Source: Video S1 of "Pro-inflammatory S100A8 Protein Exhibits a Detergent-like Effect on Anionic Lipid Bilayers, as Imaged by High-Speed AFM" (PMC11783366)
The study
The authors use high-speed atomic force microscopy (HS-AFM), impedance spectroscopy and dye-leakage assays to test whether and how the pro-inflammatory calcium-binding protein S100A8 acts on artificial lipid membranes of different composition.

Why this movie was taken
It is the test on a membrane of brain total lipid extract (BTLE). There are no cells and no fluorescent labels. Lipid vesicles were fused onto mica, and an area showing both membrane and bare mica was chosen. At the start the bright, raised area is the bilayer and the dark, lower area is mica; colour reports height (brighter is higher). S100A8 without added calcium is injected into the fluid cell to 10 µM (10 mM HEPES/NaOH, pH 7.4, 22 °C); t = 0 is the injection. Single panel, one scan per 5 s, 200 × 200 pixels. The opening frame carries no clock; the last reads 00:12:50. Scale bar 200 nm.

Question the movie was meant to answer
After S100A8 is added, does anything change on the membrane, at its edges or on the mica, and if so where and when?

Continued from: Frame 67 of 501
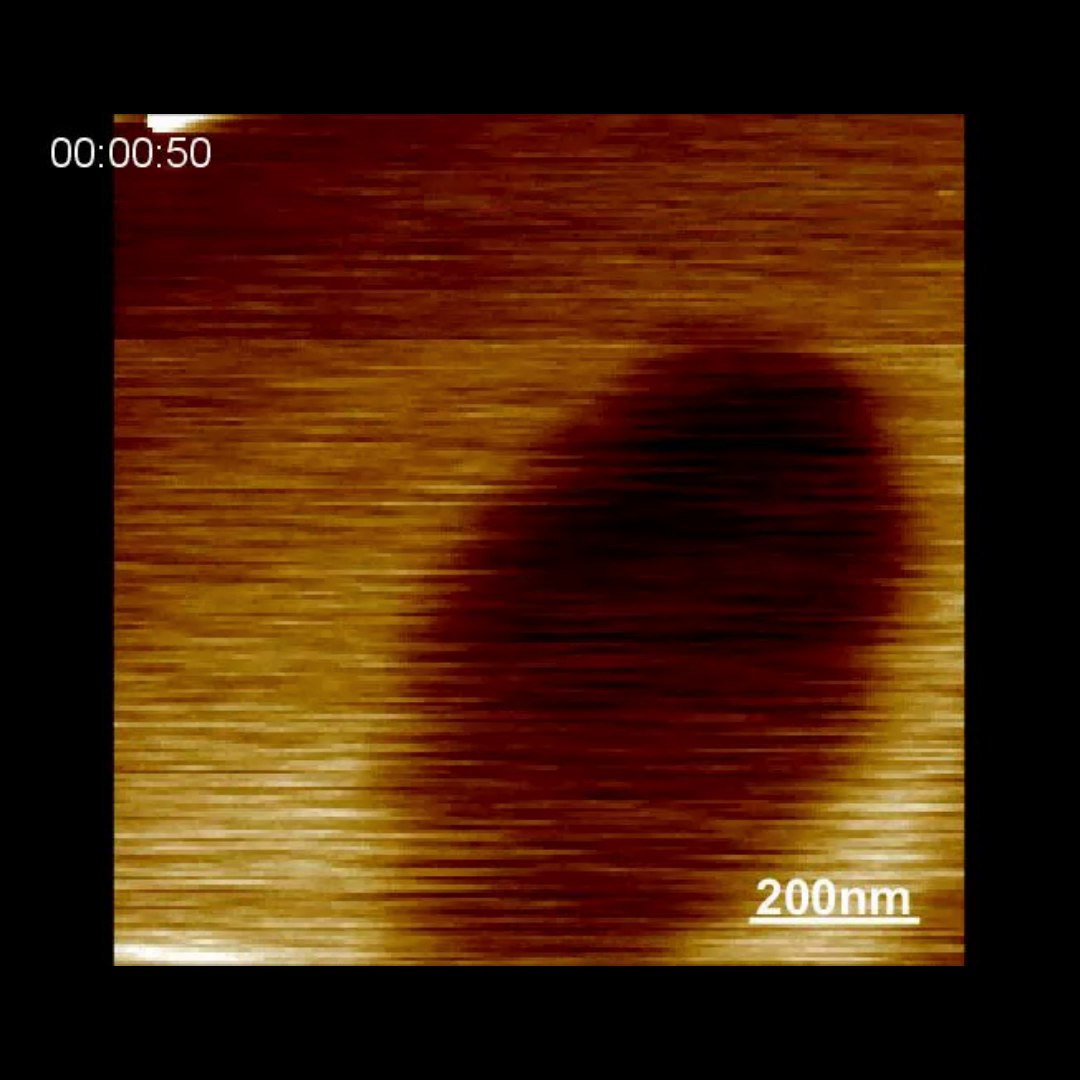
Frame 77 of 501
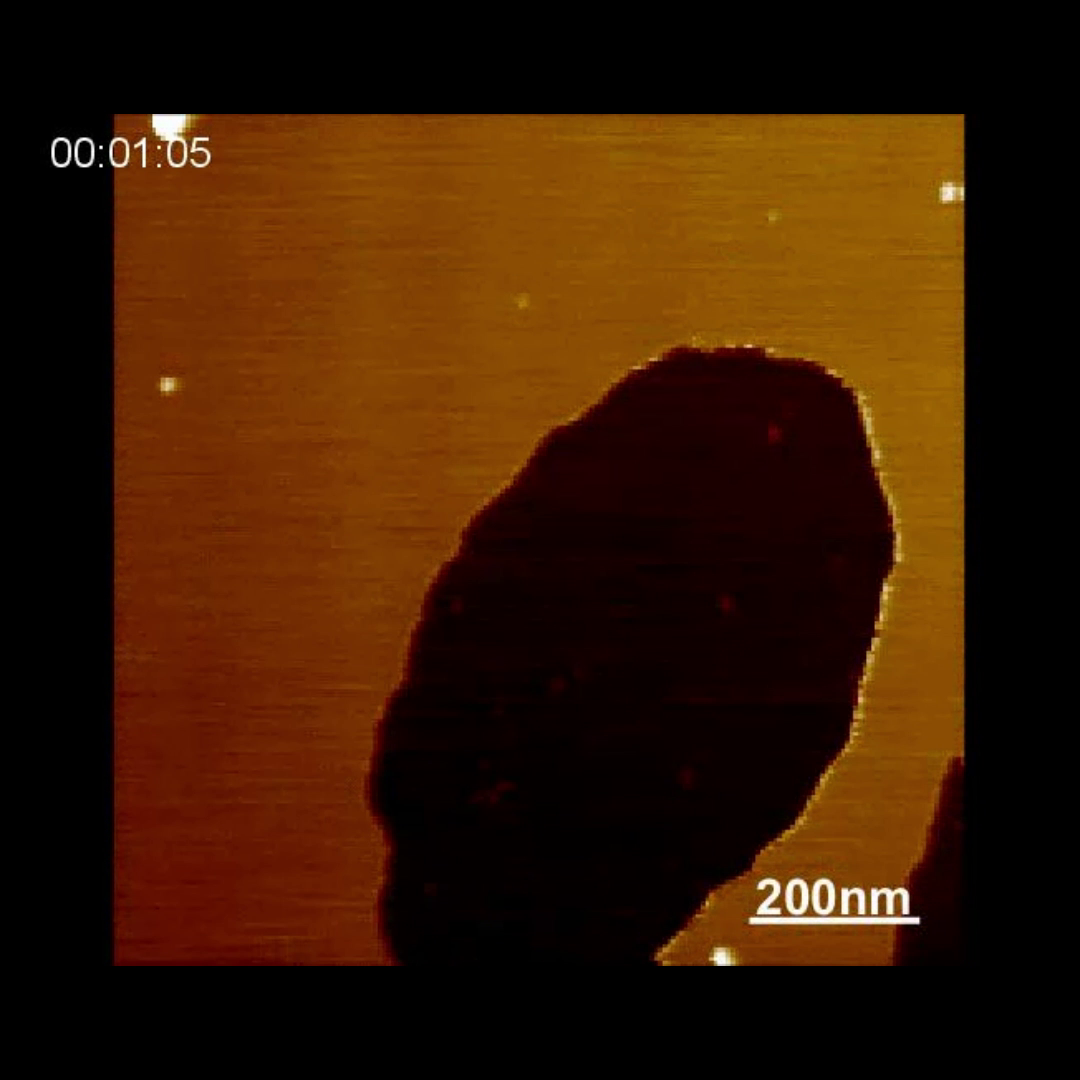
The bilayer has withstood its first minute with S100A8: tracking sharpens at 55-60 s, and by 65 s the sheet is continuous, with no visible pores or thinned patches. The second defect's edge is back in view, settling the doubt in my last note. A bridge roughly 130-150 nm across at its narrowest still separates the holes, so they have not merged, and the main defect remains about 550-600 nm wide. The lipid is therefore probably still cohesive and well adhered to mica.

Its rim now looks finely scalloped on one side. Protein binding there could roughen it, but so could thermal fluctuation or sharper tracking. The bright line follows only the opposite side, so it is more likely feedback overshoot than bound S100A8.

On the mica, a few faint specks stay put from 60 to 65 s while others, including a small cluster, differ. These could be adsorbing protein or lipid debris; similar specks preceded injection. No dense layer is evident, though the dark height scale could hide a thin one.

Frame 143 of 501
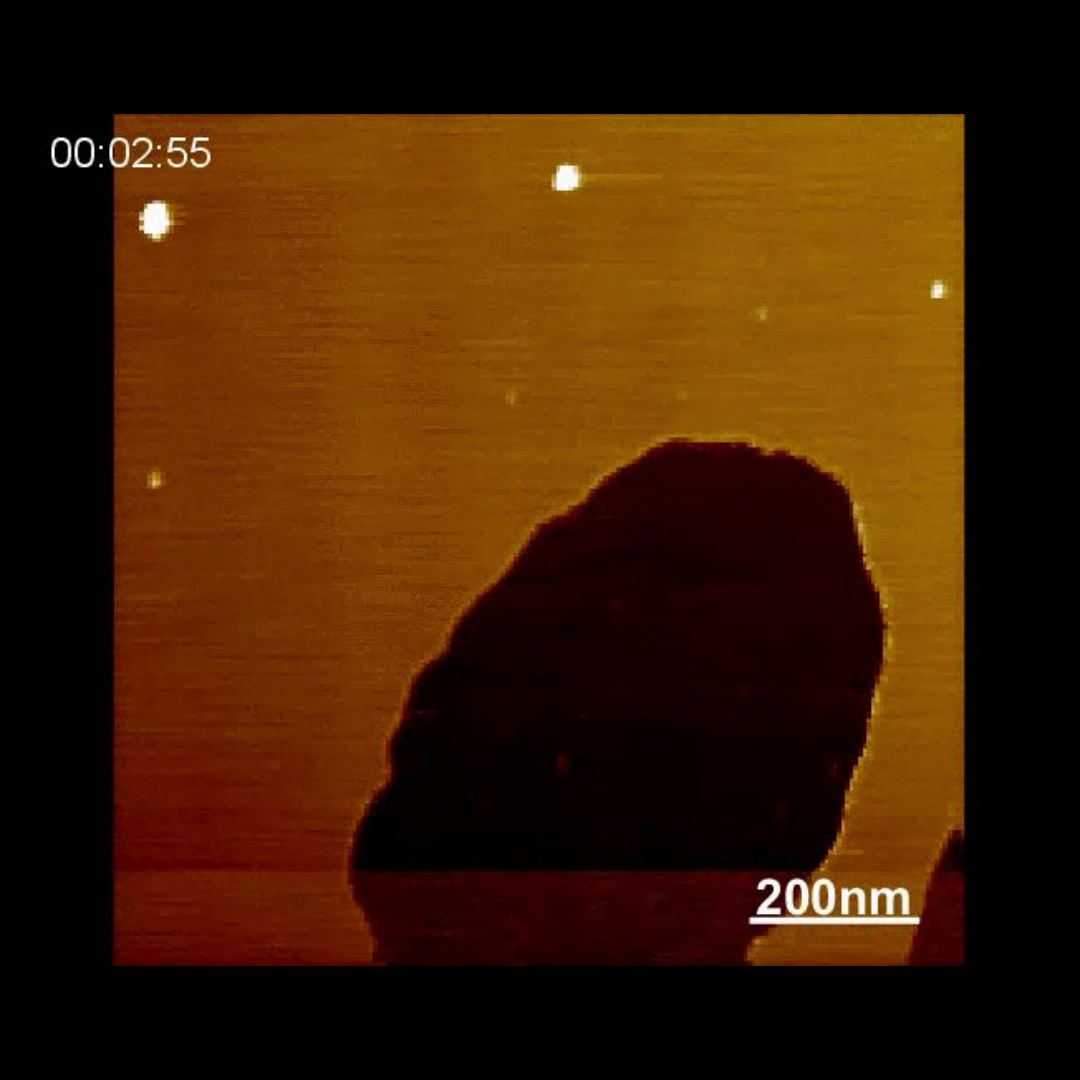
The bilayer is still resisting S100A8 almost three minutes after injection, with no pores, thinned patches or retreating edges. The field shifts by about 110 nm between 1:25 and 1:40, which also brings a second tall particle into view, so that particle is not newly bound protein. With this shift removed, rim and sheet particles keep their spacing to within about 10 nm, and the bridge stays near 130 nm wide. The broader rim bulges recur at about the same places, so pinning to the mica explains them better than the thermal fluctuation I suggested.

On the mica, one speck persists until 2:20 and is gone by 2:35 while others come and go, suggesting loose adsorption of protein or debris rather than a growing layer. In other S100 proteins, calcium exposes hydrophobic binding surfaces; without added calcium, S100A8 may interact only weakly with this lipid.

The brighter mica at 2:55 begins along one scan line across both defects, so it is probably a tip or feedback change, not a protein layer.

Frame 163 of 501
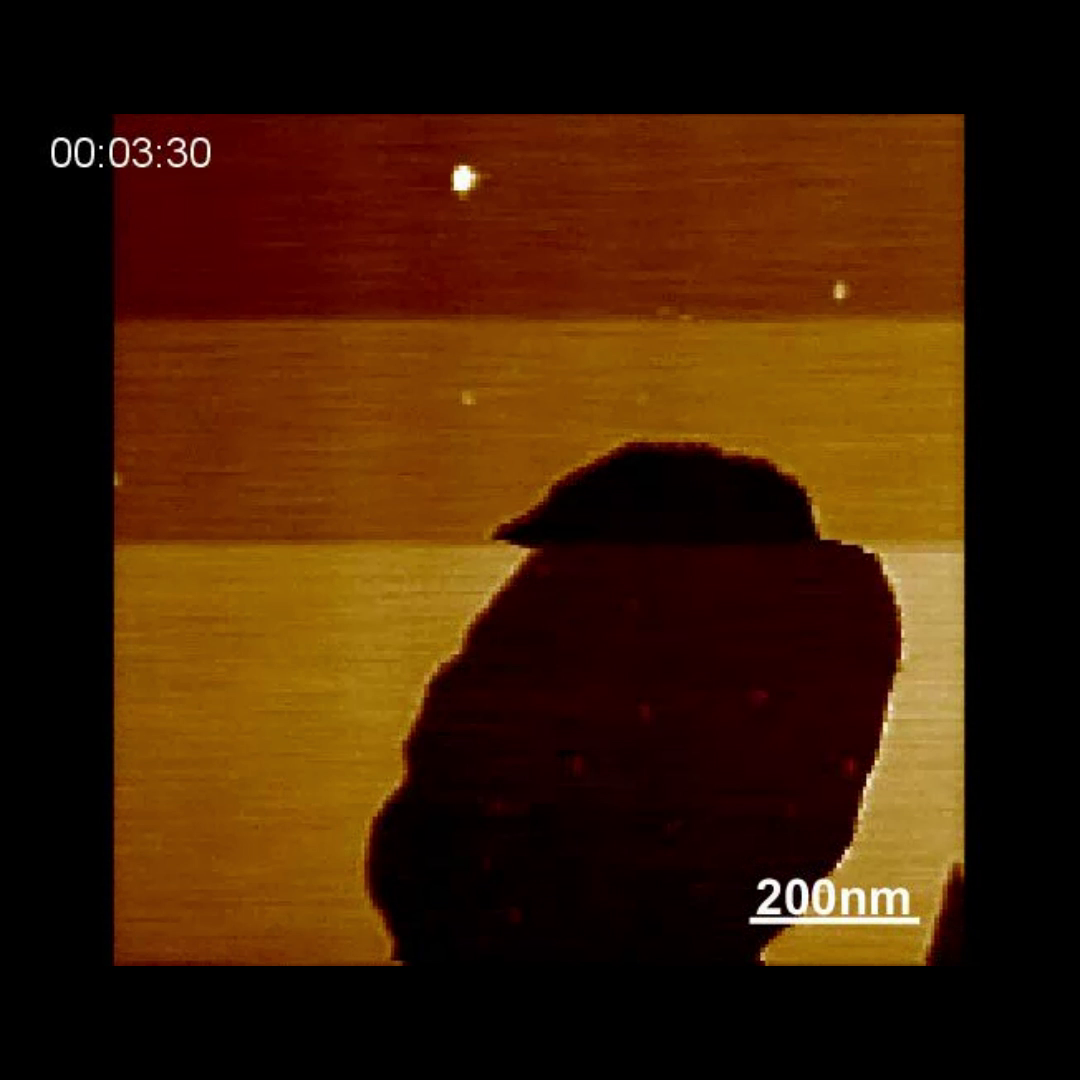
The bilayer is still holding against S100A8 at 3:30; the sharp notch in its rim is neither tearing nor lipid dissolving. The scan has split into three slabs, each offset by about 70 nm from the next, and within each slab rim and particles shift together, so the sample or scanner slipped during this scan. A fluid sheet losing lipid would not displace its attached particles this way or break along straight scan lines. Within the slabs, the rim keeps its bulges and the bridge its width, again suggesting a rim pinned to mica.

The mica now looks less indifferent. At least two specks keep their positions from 2:55 to 3:30, so loose adsorption, as I suggested earlier, does not fit all of them. More specks show at 3:30, which could be S100A8 or lipid debris settling on bare mineral, but the altered height contrast may also reveal them. No comparable spots accumulate on the lipid.

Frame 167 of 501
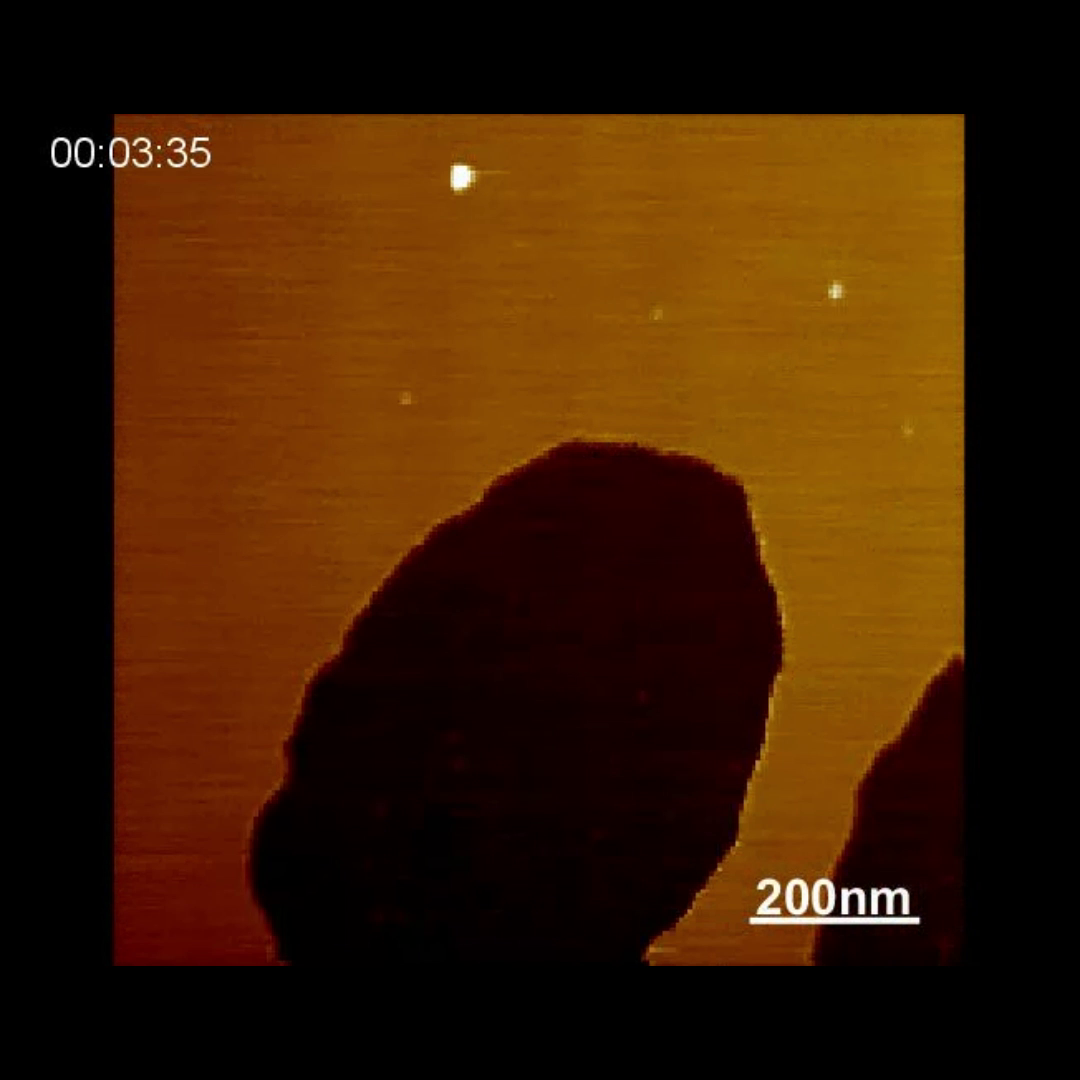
The bilayer is still withstanding S100A8 at 3:35. Its defect is whole and smoothly bounded again, so the notch came from slippage during the scan, as suspected. Torn or dissolved lipid would hardly have rebuilt the same outline within 5 s. The field now lines up with one slab of the previous scan. With each slab's offset removed, rim bulges and sheet particles return to their places, and the bridge is still about 130 nm at its narrowest. The weak spot on the sheet beyond the bridge would have lain just out of view before, so it is not evidence of new binding.

On the mica, two of the specks seen at 3:30 keep their places relative to the rim, fitting firmly held protein or lipid debris. Others can no longer be made out. They may have detached, but the mica is also darker and could hide them, so last scan's apparent increase does not support steady S100A8 build-up.

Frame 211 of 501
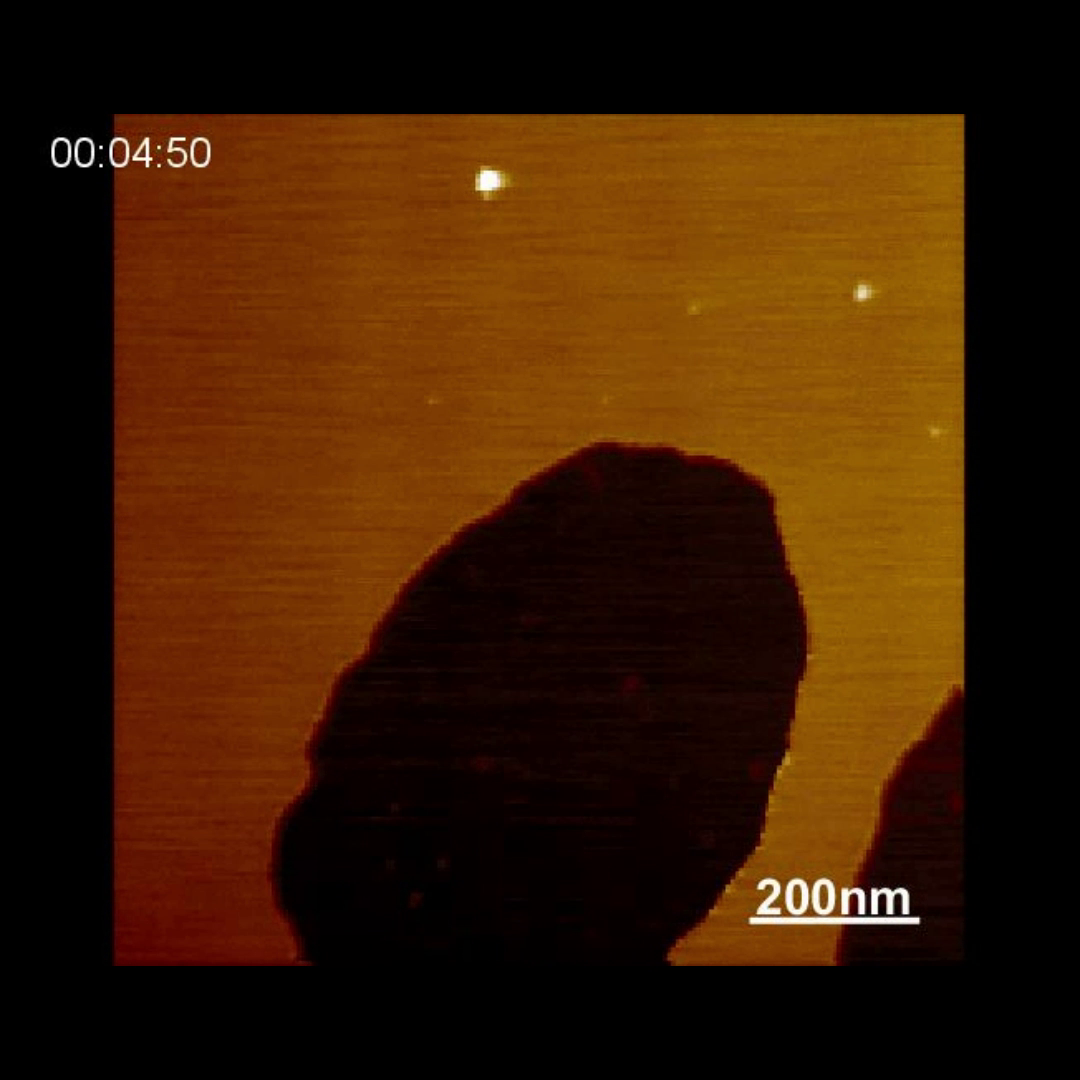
S100A8 still leaves the bilayer intact nearly five minutes after injection, and the mica is no more populated than before the protein came in. Apart from a slow drift of about 30 nm, the rim keeps its outline, staying within a few nanometres of the sheet-bound particles. The bridge also keeps its width, and no pores or thinned patches appear. Lipid is therefore not visibly leaving the sheet, even at its exposed edges.

On the mica, one speck beside the bridge-side rim and another deeper in the defect hold their places through most scans. Farther from the bridge, a small group about 100 nm across becomes recognisable around 4:10 and recurs, somewhat rearranged, to 4:50. Other specks come and go, so tightly and loosely held material probably coexist. Their number stays near 30 per square micrometre, no higher than in the minute before injection, so they could be lipid debris as easily as S100A8. The lipid shows no accumulation either; the faint new-looking sheet spot was already detectable at 3:45.

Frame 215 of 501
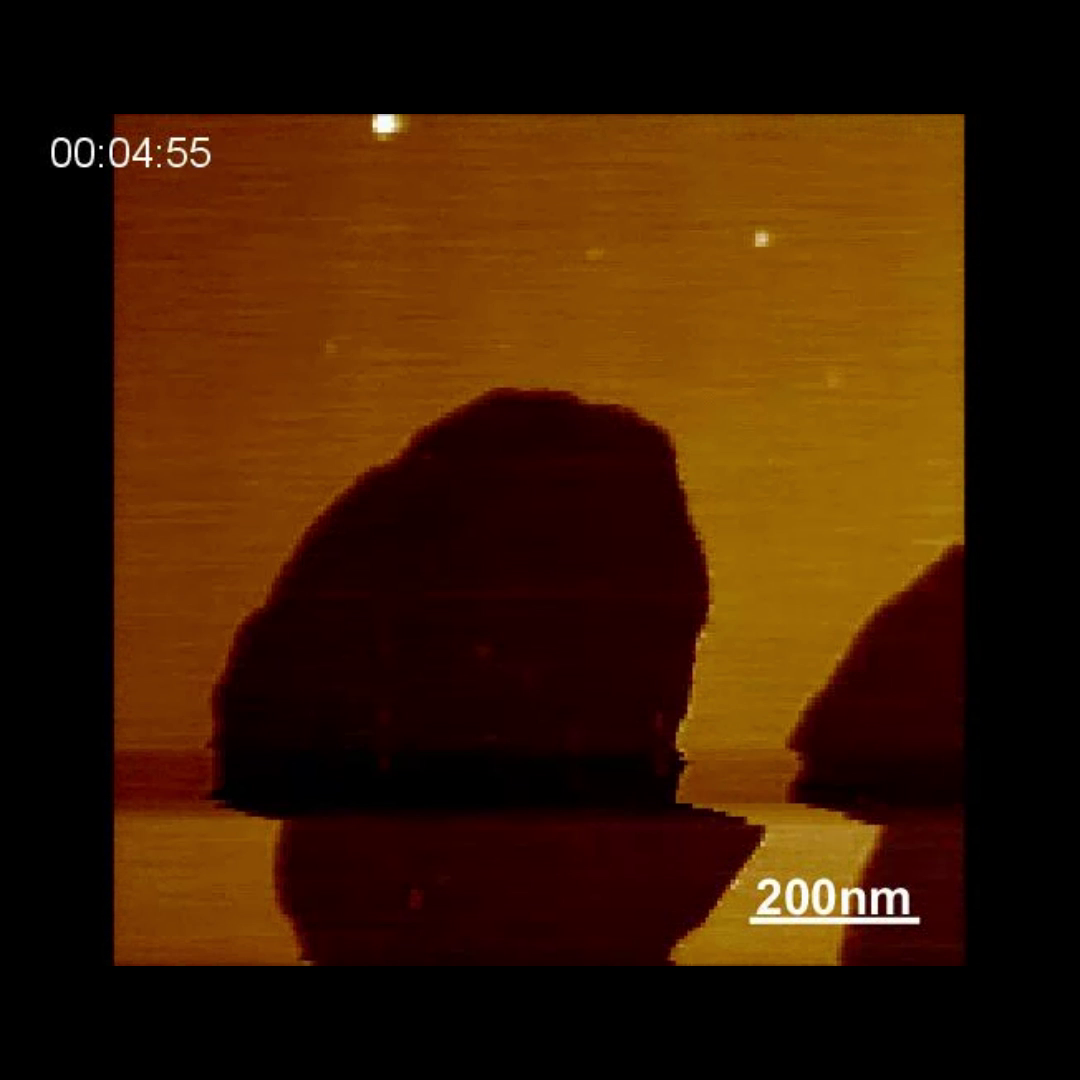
The bilayer is still resisting S100A8 at 4:55. The jagged break across the defect is another slip during the scan, not lipid tearing. Below a short distorted band the rim sits where it did at 4:50, while above it the rim and the sheet-bound particles are displaced together by about 135 nm. Lipid loss would not carry attached particles along in this way. With the offset removed, the rim bulges match and the bridge is still about 130 nm wide, so there is no sign of retreating edges or new pores. The height change over the far end of the bridge spans both bilayer and mica, so it is not protein build-up.

On the mica, the speck beside the bridge-side rim and the brightest of the small group keep their places, fitting firmly held protein or debris. The central speck has no clear match at its expected site; one about 60 nm away may be the same material moved, or a different deposit. The other group members are faint or lost, perhaps through contrast, so adsorption still looks sparse and partly reversible.

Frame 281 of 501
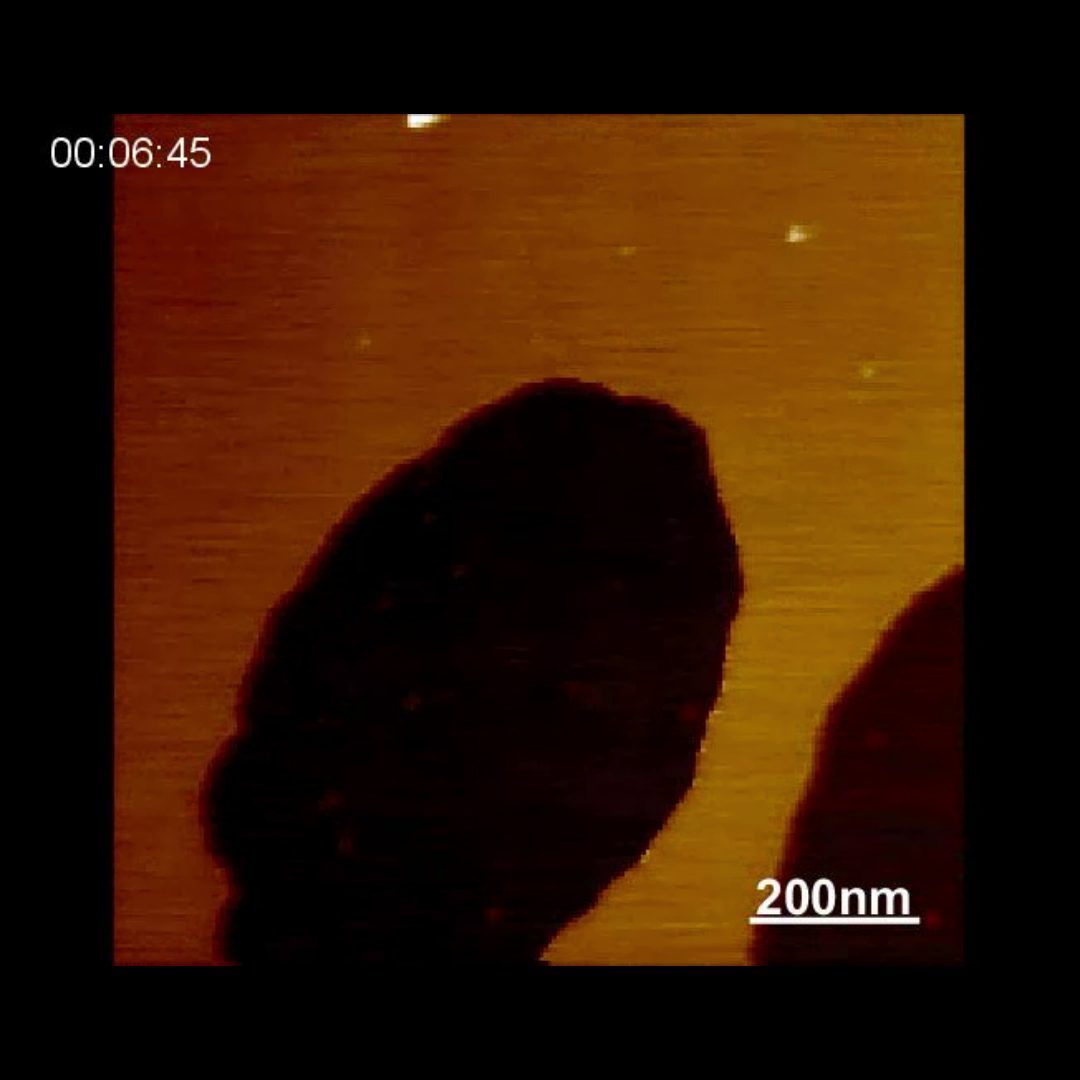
S100A8 has still not breached or visibly coated the bilayer at 6:45, so brain lipid looks stable rather than slow to fail. Slippage has ended, leaving about 45 nm of slow drift. With that removed, rim bulges and sheet-bound particles match those at 4:55, the bridge stays about 130 nm wide, and no pores or new lasting deposits appear. Near pH 7.4, S100A8 probably carries little net charge or is slightly negative, which would give weak attraction to anionic headgroups when calcium is not bridging them.

On the mica, the central speck, the one beside the bridge-side rim and part of the small group recur at their sites, fitting firmly held protein or debris. The central speck's return means its apparent move at 4:55 was probably scan distortion. Most specks fade at 6:10-6:25, when the rim also blurs, and several return by 6:45, so poorer tip resolution explains this better than desorption. Still no growing layer is evident.

